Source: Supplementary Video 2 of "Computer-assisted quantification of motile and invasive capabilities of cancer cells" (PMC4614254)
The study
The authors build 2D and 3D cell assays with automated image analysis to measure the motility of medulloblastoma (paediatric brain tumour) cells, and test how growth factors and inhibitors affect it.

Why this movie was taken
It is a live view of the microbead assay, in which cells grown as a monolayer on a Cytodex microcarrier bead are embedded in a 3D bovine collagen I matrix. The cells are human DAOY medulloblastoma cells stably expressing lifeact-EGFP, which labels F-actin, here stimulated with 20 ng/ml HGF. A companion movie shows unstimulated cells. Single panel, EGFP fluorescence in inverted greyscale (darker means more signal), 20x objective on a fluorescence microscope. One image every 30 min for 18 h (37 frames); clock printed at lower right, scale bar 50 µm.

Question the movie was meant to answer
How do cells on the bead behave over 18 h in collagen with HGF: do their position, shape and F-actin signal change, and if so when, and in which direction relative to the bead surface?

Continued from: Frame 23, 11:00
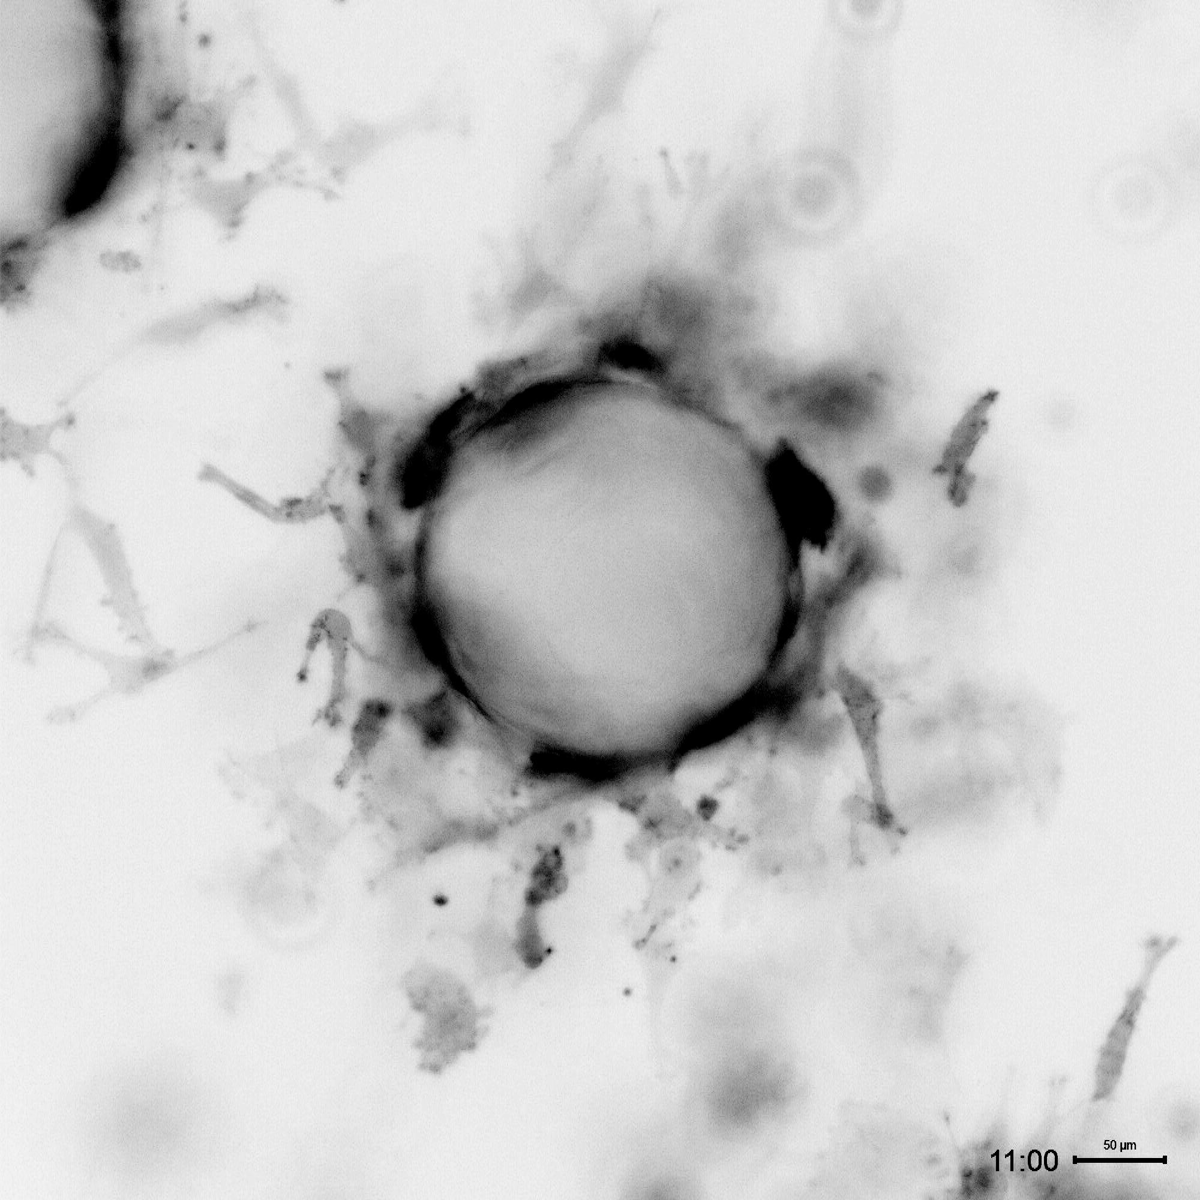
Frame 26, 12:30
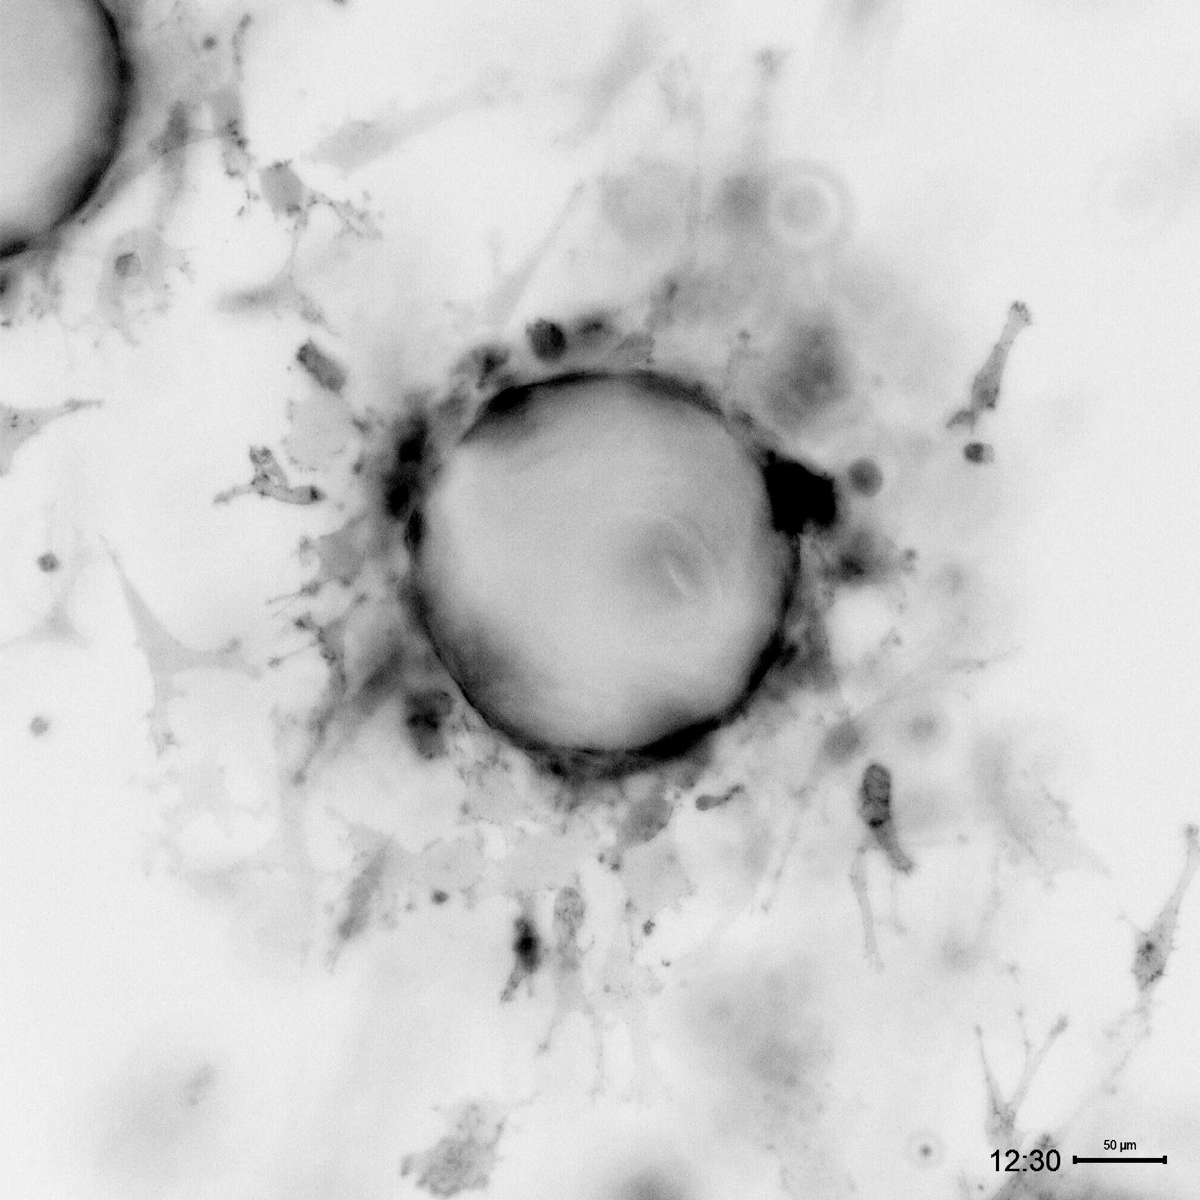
The remaining layer is now shedding cells almost all round, while the free DAOY cells settle into cycles of reach, grip and rear release. On the upper left, a dense mass lifts off the bead by 12:00 and loosens into lumps by 12:30; nearby, rounded bodies now sit just off the top. The block on the V's flank holds. Below, two dense clusters merge into a thin continuous arc, so the islands were not all lasting; cells may have respread, or focus shifted. The neighbouring bead's band thins too.

The spindle cell shows the cycle best. Pale, thin processes at its front are long by 11:30 and end about 60 µm farther out by 12:30 than at 11:00; they probably belong to it, though a second thin cell at its tip is possible. Between 12:00 and 12:30 its rear comes forward about 50 µm, probably by myosin contraction once the front holds collagen. Beyond the block, a cell shortens at 11:30, leaving a fragment behind, then re-extends, its front gaining about 45 µm. The broad cell below travels about 70 µm farther, steadily and without long processes. Opposite, the long leading process collapses by 12:00 and the cell rebranches.

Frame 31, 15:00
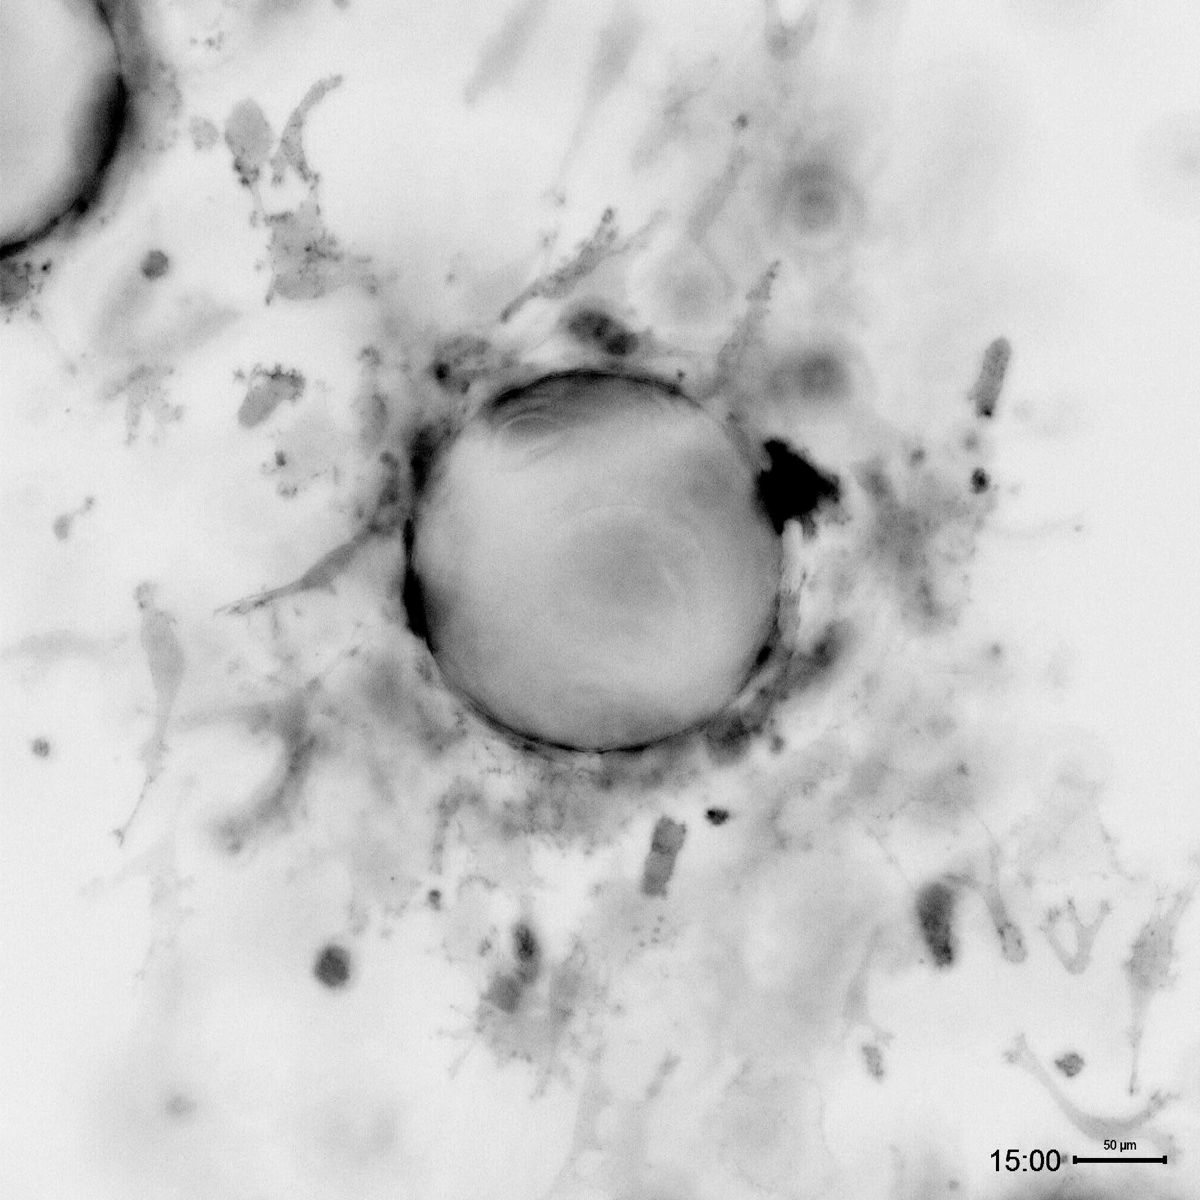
The DAOY cells keep leaving the bead, and at least one probably divides as it does so. Just below the bead, an elongated cell rounds up at 13:30 and becomes two similar, adjoining bodies at 14:00 to 14:30; by 15:00 they are rod-like. Rounding before a symmetric split fits mitosis better than blebbing, so proliferation may add to the invaders. Just off the top, a small cell parts from a dense mass at 14:00 and elongates by 15:00, while the mass becomes a smooth oval at 14:30 and shows two unequal lobes at 15:00, a second but blurred candidate. Another cell, farther out, rounds by 14:00 and stays single, which could be mitosis or injury.

Much of the remaining layer thins to a rim, though focus shifts by 15:00. The block on the V's flank persists with a ragged edge. Opposite, a tapered process reaches about 100 µm out.

The spindle cell's body travels about 65 to 75 µm outward and turns away from the long thin processes, which remain as separate pieces from 14:00. Direction varies, however: a forked cell, perhaps from another bead, comes about 60 µm back inward by 14:30 and stands as two separate pieces at 15:00. The cell beyond the block advances, then backs up about 40 µm, so its net travel is small.

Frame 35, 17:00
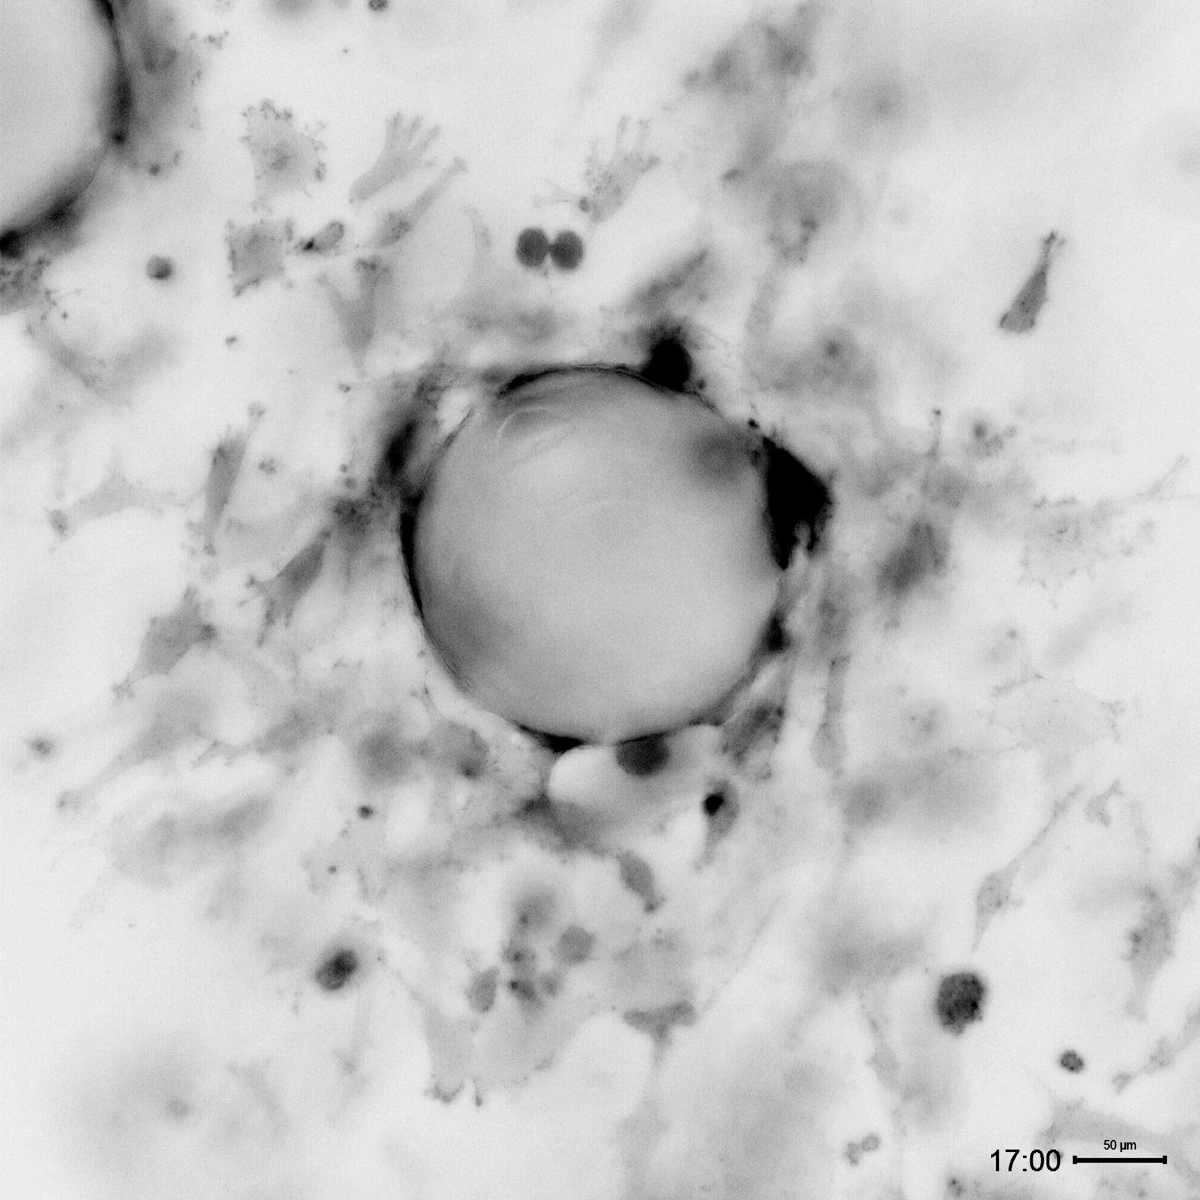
Proliferation now clearly accompanies invasion. Above the bead, the small cell that had parted from the bead's top spreads, then rounds into a smooth sphere at 16:30 and becomes two equal, touching spheres at 17:00. In DAOY cells outside the monolayer, this is the movie's clearest division: adhesions loosen, the cortex stiffens, and probably an actomyosin ring then splits the cell. The earlier pair below the bead is joined only at a narrow point at 16:00 and apart by 16:30, strengthening that division too. The cell that rounded by 14:00 remains single, making ordinary mitosis less likely. The spindle cell, now short and stout, travels about 40 µm farther outward and draws into a round, rough-surfaced body by 17:00, its fate open.

The bead-bound layer keeps breaking up. Its top band gathers into a dense bulge by 16:30, probably by contraction; cells on the upper left lift away, and a gap opens underneath. The block stays attached but lengthens along the bead. Beyond it, the cell that had backed up extends a process by 15:30 and moves about 50 µm farther out. Opposite, the tapered process shortens by roughly 20 µm while its cell body thickens and shifts outward, as if the body is catching up rather than the cell retreating. Escape therefore continues unevenly, cell by cell.

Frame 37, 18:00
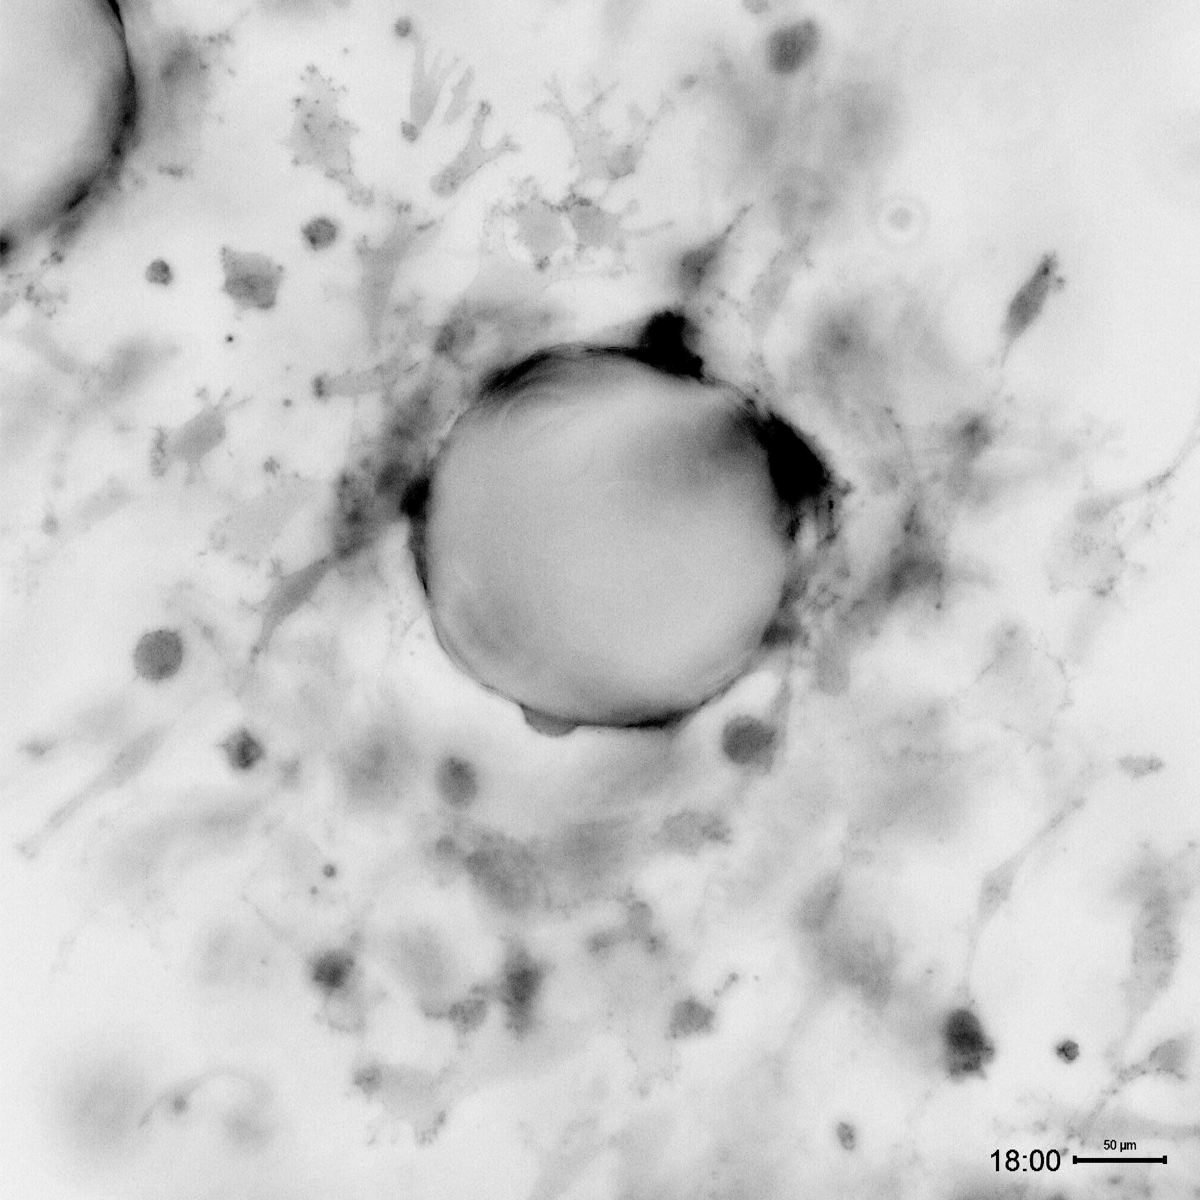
The DAOY cells end the movie dispersing and dividing, with the bead largely stripped: dense cover spans about a third of its outline, against nearly all at the start. The pair above the bead confirms its division: the two spheres flatten by 17:30, and by 18:00 are two lacy cells rimmed with fine actin-rich processes. The daughters have probably relaxed the stiff mitotic cortex and rebuilt adhesions to collagen within an hour. On the left, another spread cell becomes a smooth sphere by 18:00, perhaps entering mitosis. By contrast, the spindle cell that was round at 17:00 elongates again by 17:30, then shortens about 20 µm farther out, so its rounding was probably a contractile pause in migration.

The bead itself shifts about 10 µm toward the side holding the block and top bulge, while the neighbouring bead hardly moves. This widens the gap below, leaving a thin rim and one low bump. Attached cells pulling on collagen could cause the shift, but force is not reported. Over 18 h, reach came first, bodies left from about 4 to 5 h, and net movement was outward despite reversals. Unstimulated cells fill far less of the nearby gel by 18 h, which fits an HGF effect, but their bead starts more sparsely covered.

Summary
DAOY cells turn from a continuous layer on the bead into scattered single invaders in collagen. At 00 they show only short actin-rich processes. By 02:30 longer processes probe the gel while bodies stay put, and from 04:00 to 05:00 the first bodies rise off the bead. By 07:30 whole cells stand clear of it. The layer splits from about 08:00 and forms islands by 11:00. By 15:00 much of it is a thin rim, although focus also shifts. Dense cover falls from about 94% of the bead's outline to about a third at 18:00.

Free cells reach forward, then bring up the rear. Actin polymerisation probably drives the reach and myosin contraction the rear, with collagen as the grip. Progress is uneven, with reversals and pauses. Some cells round and divide: very probably one between the beads at 09:00 to 09:30, probably one below the bead at 13:30 to 14:30, and clearly one above it at 16:30 to 18:00. In other work, HGF drives DAOY cells off such beads into collagen, and a c-Met inhibitor blocks this (PMC4302160).

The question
Position and shape clearly change, and net movement is away from the bead surface. Processes lead by 02:30, bodies follow from 04:00 to 05:00, and dispersal is widespread by 11:00 to 18:00. Cells change from a bead-bound layer to branched, spindle, compact or round forms. F-actin signal moves from the band into protrusions and free cells, but saturation and focus drift prevent any claim about F-actin per cell. Some movement runs along the bead or back toward it.

The movie therefore answers the descriptive question clearly for position and shape, and partly for F-actin. It does not by itself show that HGF causes the invasion. In the companion movie without HGF, a few cells also leave, but signal covers only about 11% of the gel 25 to 130 µm out at 18 h, against about 61% here. That fits an HGF effect. It is one bead each, however, with different starting cover and display scaling.

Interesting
Cells divide within the invasion zone. The sphere above the bead at 16:30 becomes two at 17:00, and both daughters have respread by 18:00. This cell had parted from the bead's top only about 2.5 h before rounding. Division could add to the invading population. I am confident of this division but not of its overall contribution. A nuclear marker with lineage tracking, and a division block, would test it.

One dense block stays attached on the bead's flank from about 09:30 to 18:00 while neighbours leave. Its cells may keep stronger adhesion or respond less to HGF, or they may simply be piled up. In the last hour the bead shifts about 10 µm toward the side with this block and the top bulge, perhaps pulled by cells gripping collagen. Persistence and shift are clear, causes unknown. Confocal imaging with cadherin, integrin and phospho-Met staining, and beads in the gel to read traction, could distinguish these.

Free cells travel in different forms. The broad cell below moved about 70 µm between 11:00 and 12:30 without long processes. The spindle cell moved about 115 µm farther from the bead between 12:30 and 18:00, at first behind long thin processes, then as a short, stout or briefly round body. This suggests flexible migration modes, even within one cell, with moderate confidence because processes could lie out of focus or belong to a neighbour. Three-dimensional imaging with Rac, ROCK or protease inhibitors would test it.

